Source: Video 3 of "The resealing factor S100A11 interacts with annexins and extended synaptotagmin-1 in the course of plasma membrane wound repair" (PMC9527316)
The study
The authors use a laser to make a small wound in the plasma membrane of single cultured human endothelial cells, and test what the calcium-binding protein S100A11 and its possible partners do in repair. Cells with and without S100A11 are compared, with extracellular calcium or with the calcium chelator EGTA.

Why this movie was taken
It is the wild-type reference for the dye-entry assay. The cells are unmodified EA.hy926 cells (a HUVEC/A549 fusion line) in buffer; by its place in the list this is the recording with extracellular calcium (2.5 mM), though the legend's internal numbering is inconsistent. The only channel is FM4-64, a dye that cannot cross an intact membrane and fluoresces strongly when inserted into lipid membranes; the 'red fire' colour scale shows its intensity. A white triangle marks the site of the 820 nm laser wound, at the cell edge. Confocal microscopy, single panel, 1.89 s per frame, 120 frames; clock in min:s, with wounding at 0. Scale bar 10 µm, as in the matching figure.

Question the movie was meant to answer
After a laser wound, does FM4-64 signal change in a wild-type cell, where, and over what time?

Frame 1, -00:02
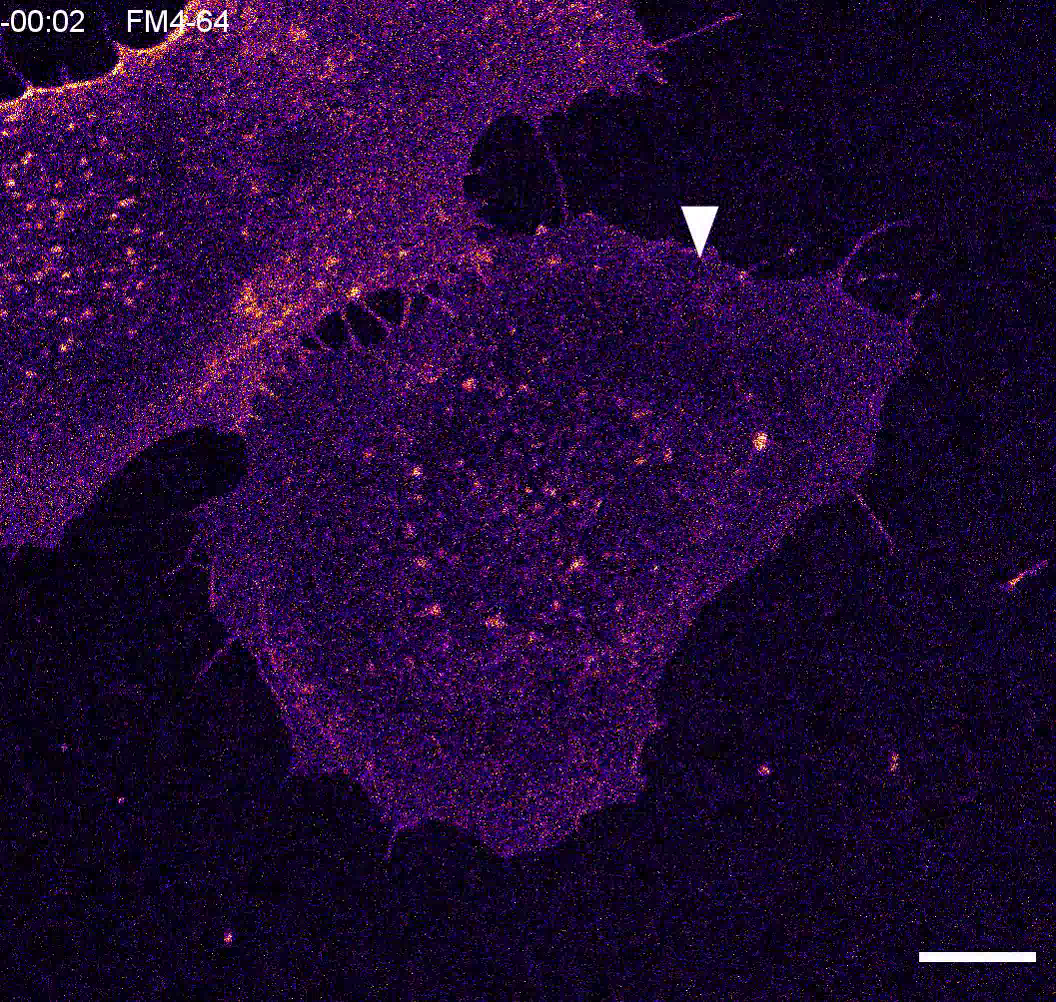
This endothelial cell is still intact. Its plasma membrane separates a cytosol with calcium around 100 nM from a buffer with, if this is the calcium recording, 2.5 mM, so any tear would let calcium flood down a gradient of more than ten-thousand-fold. In other cells that influx is the signal for repair: annexins and S100 proteins bind the torn membrane, and vesicle fusion, membrane folding or shedding help close the hole. FM4-64 reports the breach itself. It now sits in the outer leaflet, giving the spread cell a faint, even label that also outlines thin protrusions at the free edge and the strands bridging gaps to the neighbour. A hole would admit it to the much larger area of internal membranes, such as the ER and nuclear envelope, where it would fluoresce; sealing should stop further entry.

The interior shows no such filling. The scattered puncta, mostly in the central region, are probably endosomes that took up dye by normal endocytosis, and the neighbour has them too. The membrane at the marked edge is no brighter than the edge on either side, so this is the baseline: new signal spreading inward from there would indicate dye entry, although local membrane accumulation during repair could also brighten the site.

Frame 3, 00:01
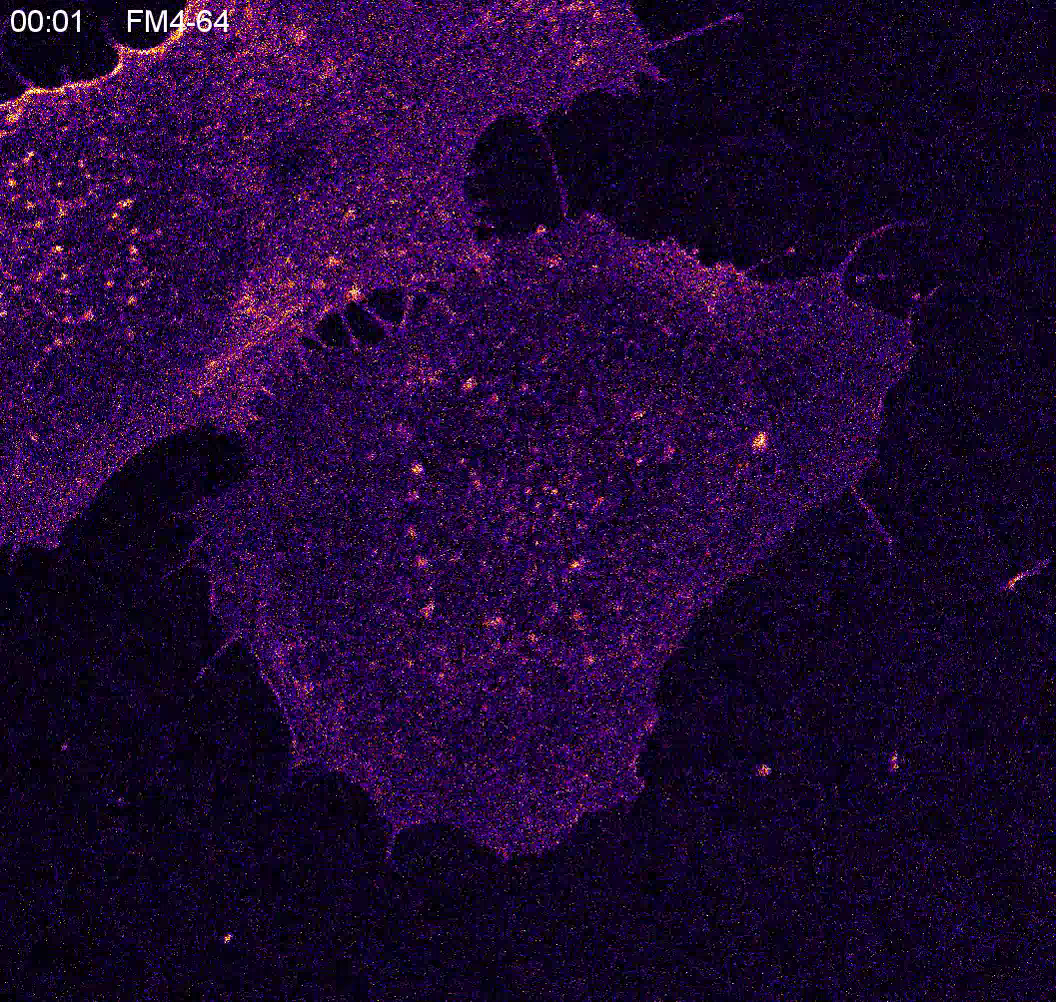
The laser has now probably torn the plasma membrane, and FM4-64 is starting to enter. In the first frame after wounding, a patch at the marked edge has brightened along roughly 10 µm of margin and a few micrometres inward. At 00:00 this edge still looked as it did before, so the change arose within one 1.89 s frame. The margin there also looks more jagged, perhaps from local membrane or cortical damage.

The label probably rises because dye passing through the hole reaches the inner leaflet and nearby ER. Those membranes would capture it, which would explain why the signal stays near the breach although a free small molecule could diffuse much farther in this time. Folded membrane or calcium-triggered vesicle fusion could add to the signal, and this channel cannot separate them.

The rest of the cell, its endosome-like puncta and the neighbour remain at baseline, so the response is local. Nothing yet shows whether the hole is closing.

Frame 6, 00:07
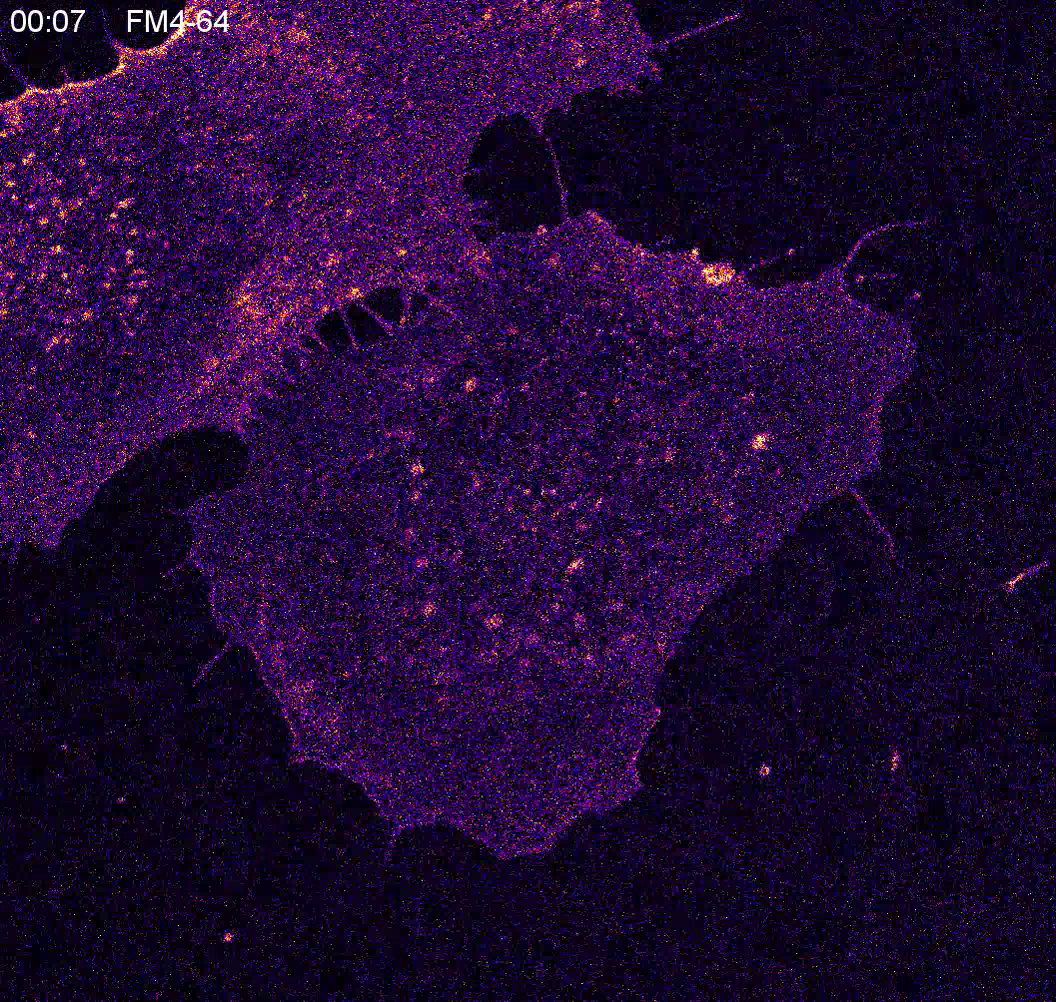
The cell is concentrating its response in one small spot of dye-rich membrane at the wound. The diffuse FM4-64 patch first strengthened and spread until about 00:03, to some 20 µm of margin and about 6 µm inward. By 00:05 an intense focus, about 3 by 2 µm, had appeared within it at the margin, with a small bright knob beside it. The focus is still brightening at 00:07, while the once-jagged edge on either side starts to draw back.

This focus is probably torn membrane folding up or vesicles clustering at the breach, with dye entering through the hole reaching their hidden surfaces. In other cells, calcium-activated annexins with S100 partners, plus cortical actin, gather membrane in this way.

The diffuse patch has not vanished: around the focus it keeps roughly three quarters of its peak. It has stopped growing, as expected if dye supply has dropped, and what remains could be dye in ER and other membranes just behind the wound. The start of its decline could mean dye moving on to other membranes or a local swelling relaxing. The rest of the interior and the neighbour show no filling, consistent with limited entry, but a focus that is still brightening does not prove the hole is sealed.

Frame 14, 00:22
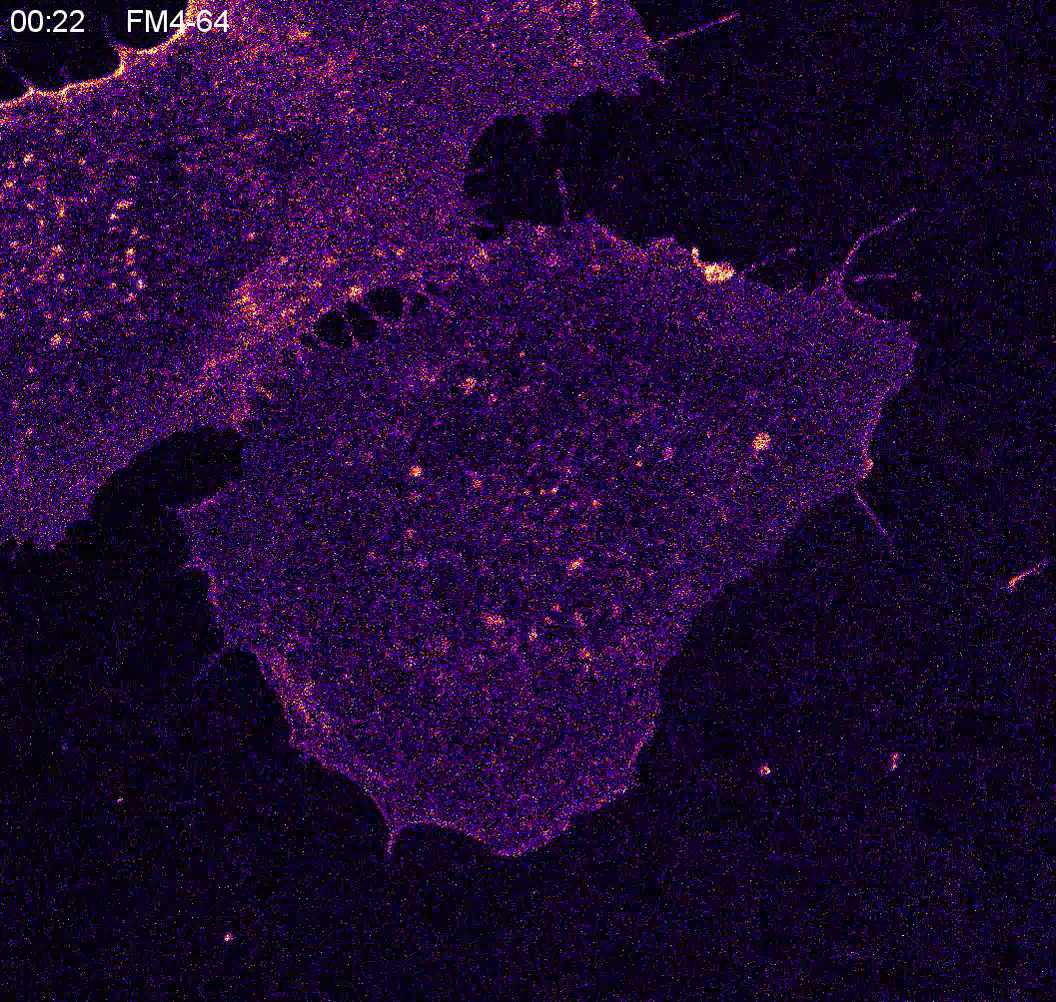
The cell is now holding the wound response in one place while the signal around it subsides. The dye-rich focus reaches its full brightness by about 00:09 and then stays level, still about 3 by 2 µm, with the small labelled knob beside it. The diffuse patch behind it fades steadily to well under half of its peak, without advancing inward.

Continued entry through a wide hole should keep staining ER and nuclear envelope farther in, yet the deeper interior remains near baseline. Sealing, or at least strong restriction of the breach, is therefore likely; in other mammalian cells the first repair response takes about 10–45 s (PMC6802926). The fading patch probably reflects dye redistributing among internal membranes or local swelling relaxing, once supply has dropped.

The lamella on both sides of the focus draws back by about 1–2 µm within some 12 s of wounding, while the focus itself stays. This closeness in time and place makes wound-triggered cortical contraction plausible, though no calcium or actin reporter shows it. The strand bridging the gap to the neighbour also comes free of the neighbour from about 00:15 and shortens toward this cell, perhaps pulled loose by that contraction. The nearby side margin gains a thin labelled rim and draws in slightly, perhaps by edge folding.

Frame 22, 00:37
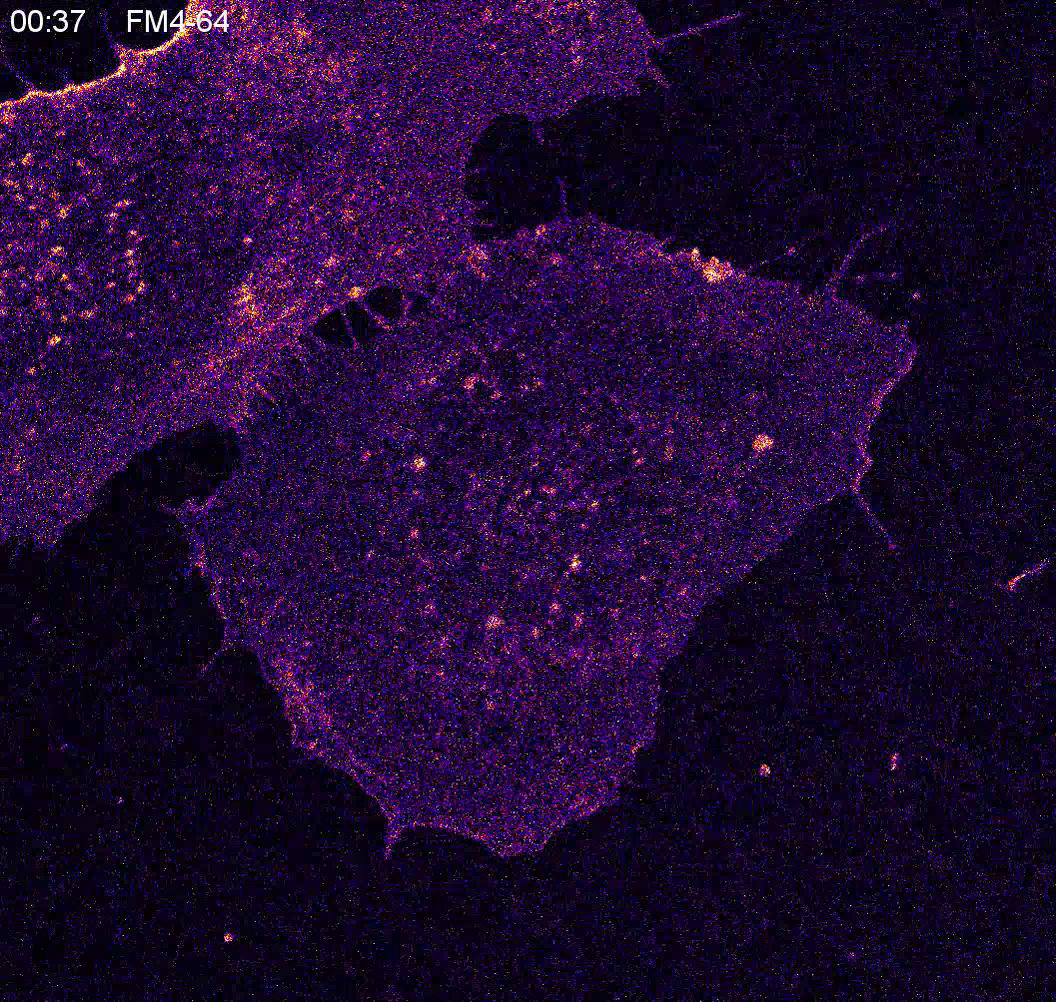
The cell has stopped adding labelled membrane to the wound and is now reshaping what it gathered. The FM4-64 focus keeps its position, but from about 00:34 a rounded lobe a little under 1 µm wide bulges from its outer face, and its brightness begins to fall below the level held until about 00:30. The endosome-like puncta do not dim with it, so bleaching or a general focus change is unlikely. The gathered membrane may be loosening or moving partly out of the plane; the lobe could be an outward bleb or bud, but nothing pinches off.

The diffuse patch behind the wound has faded to about a quarter of its peak. A dye supply through an open hole should instead have kept feeding internal membranes. The deeper interior stays near baseline more than 30 s after injury, which strengthens the case for a sealed or very restricted breach.

The lamella that had drawn back beside the wound pushes out again toward the neighbour, by roughly 1 µm, so that retraction was transient. At the contact with the neighbour, the smallest gaps narrow or close while thin strands persist, probably through protrusion and adhesion. Nothing ties this last change to the wound.

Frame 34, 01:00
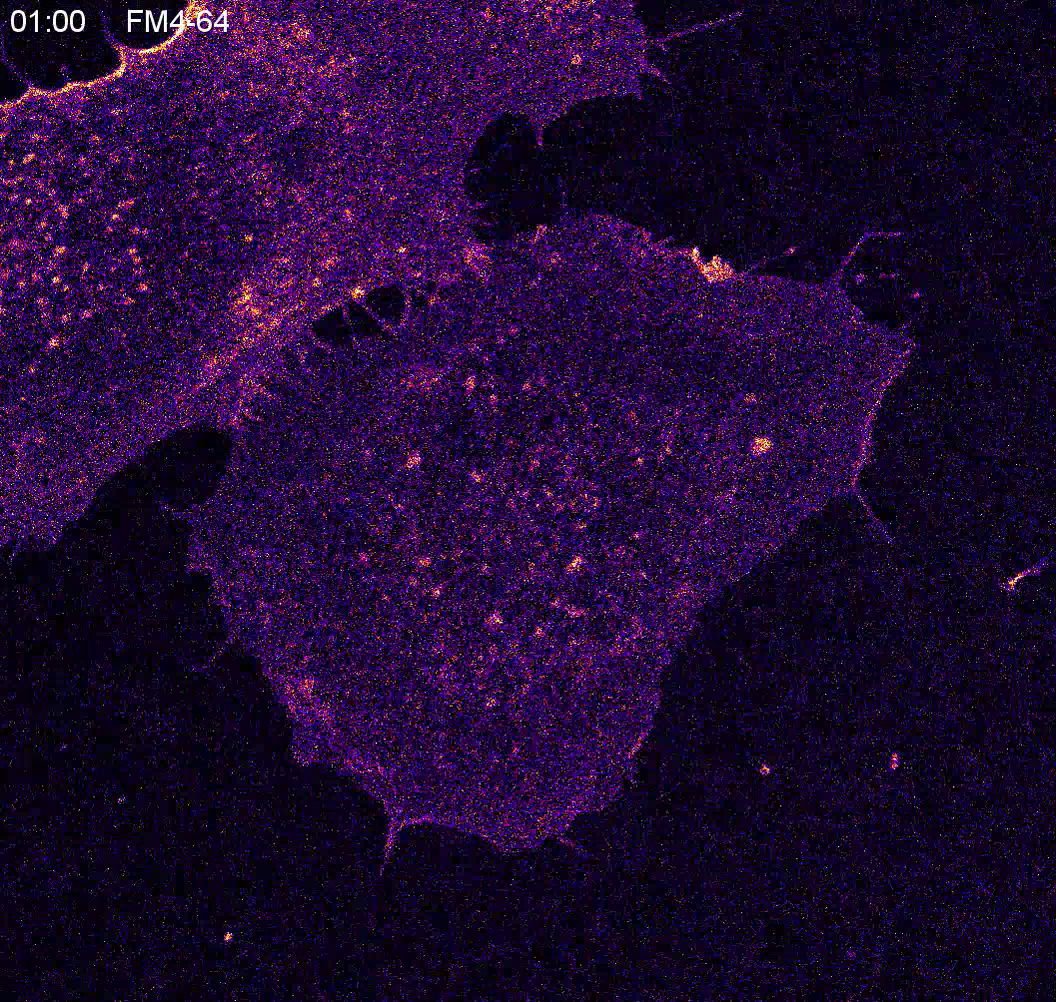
The cell settles its repair site into a steady state. The dye-rich cap dims until about 00:45, to roughly a fifth below its earlier plateau, and then holds that level; because neighbouring puncta keep their brightness, the membrane of the cap itself has probably loosened or redistributed. Its place and overall size do not change. The cap looks lobed, with the rounded bulge still attached to its outer face, as retained folds or clustered vesicles might, and it has not been visibly shed or internalised.

FM4-64 remains in the buffer, yet no front of label advances from the wound a full minute after injury. This fits a barrier that has stayed closed to the dye, although a very slow leak could escape detection.

The margin toward the neighbour continues to edge outward. Farther along the free edge, it draws in by a little under 1 µm to form a shallow bay beside processes that were already there. Actomyosin contraction could do this, but ordinary edge turnover is as likely as a wound response. The endosome-like puncta make only small movements, with no visible mass recruitment to the cap.

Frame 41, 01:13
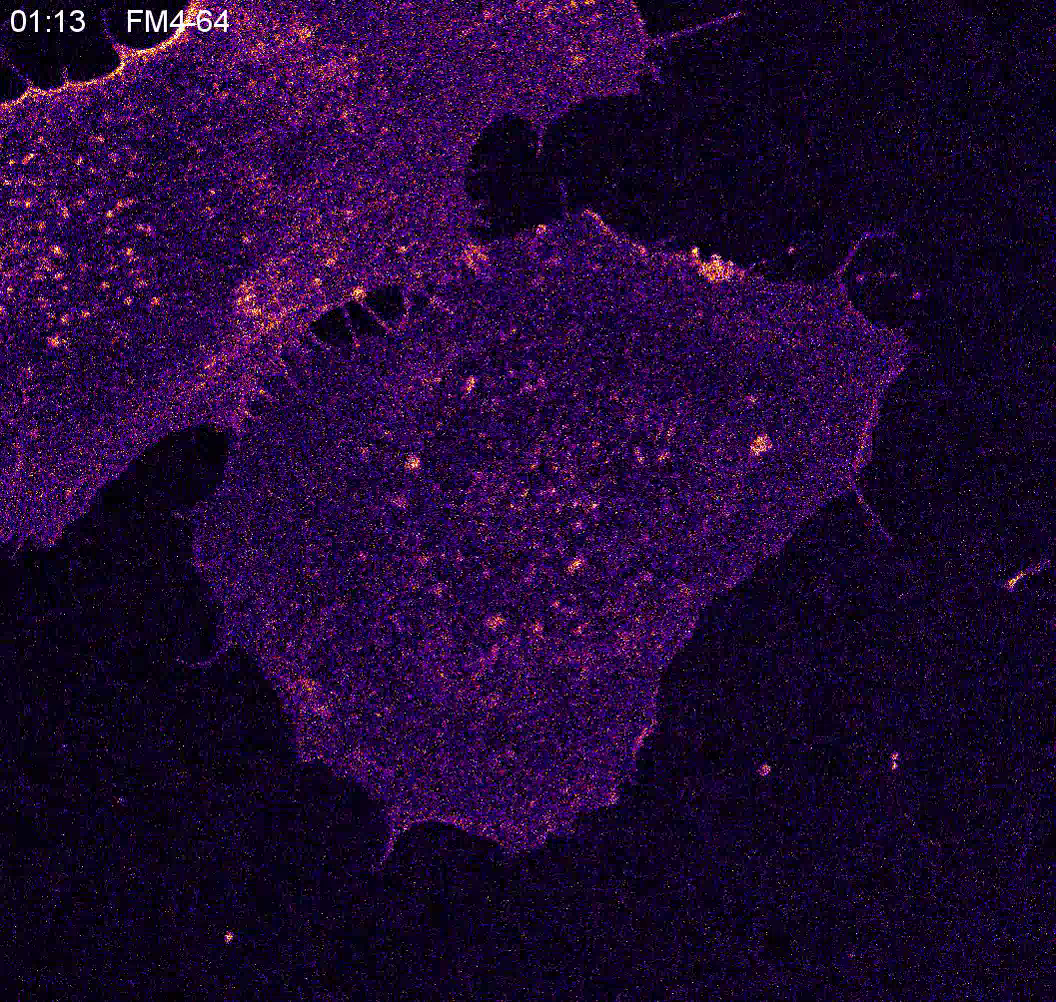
The cell's repair site stays stable while the margin next to it remodels. The dye-rich cap keeps its place, lobed shape and brightness, and the small knob beside it persists. The FM4-64 signal of the central cytoplasm has crept up by less than a tenth since about 00:40, but the neighbour's central region brightens over the same period too, by a little less, and no front spreads from the wound. Ordinary uptake or slow label equilibration can explain most of this, so the likely state remains a closed or tightly restricted breach, with the gathered membrane neither visibly shed nor taken in.

Between the cap and the gap to the neighbour, the rounded free edge draws in by about 1 µm, mostly after about 01:06. It becomes a straighter, slightly concave margin with a pointed corner and a thin labelled rim. Cortical actomyosin tension between adhesion points would produce this shape, and the rim is probably membrane folded or curled as the lamella retracts. Its closeness to the wound makes a delayed response possible, but similar retraction elsewhere on this cell points equally to ordinary edge turnover. The endosome-like puncta only jiggle locally, with no directed movement toward the cap.

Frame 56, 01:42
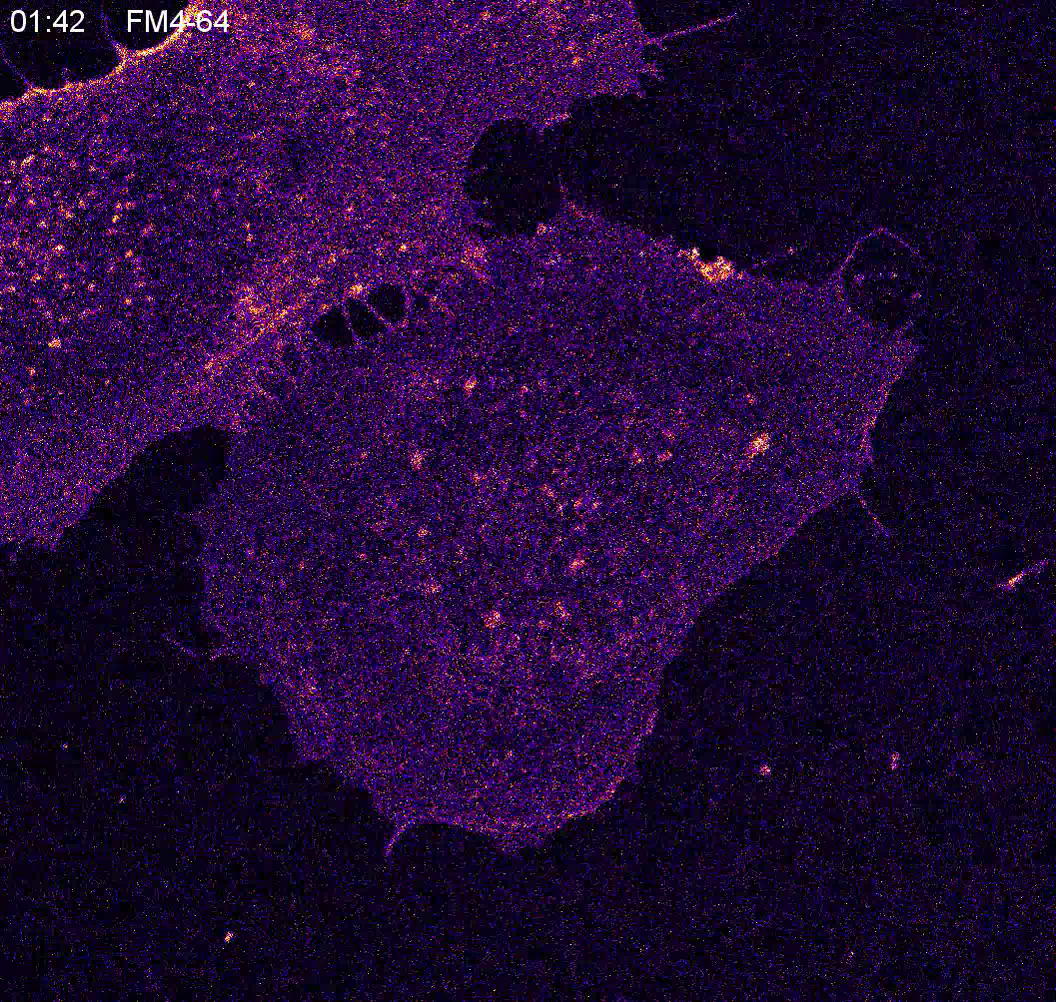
The cell is maintaining its repair site, not remodelling it. More than 100 s after wounding, the lobed, dye-rich cap and its small knob remain at the same margin, with no lasting change in size or brightness beyond frame-to-frame fluctuation. The interior shows no spreading FM4-64 front, and its slight earlier rise has levelled off, so the barrier probably remains closed to the dye. The cap's persistence suggests that its membrane is being retained, since no shedding or bulk uptake is visible.

The endosome-like puncta shift only locally, as ordinary vesicle traffic would, without converging on the cap. The brightest one stretches from about 2 to 2.7 µm, perhaps by tubulation or because clustered vesicles separate.

The edge remains active. The pointed corner near the wound rounds off by about 01:26 and then sharpens again at the base of this cell's short process in the gap. The neighbour's own short process, pointing across that gap, withdraws from about 01:24, so the two tips do not rejoin. The opposite flank draws in slightly while the margin near the far corner pushes out a little. This mixture of retraction and protrusion favours ordinary actin-driven edge turnover over a cell-wide wound contraction.

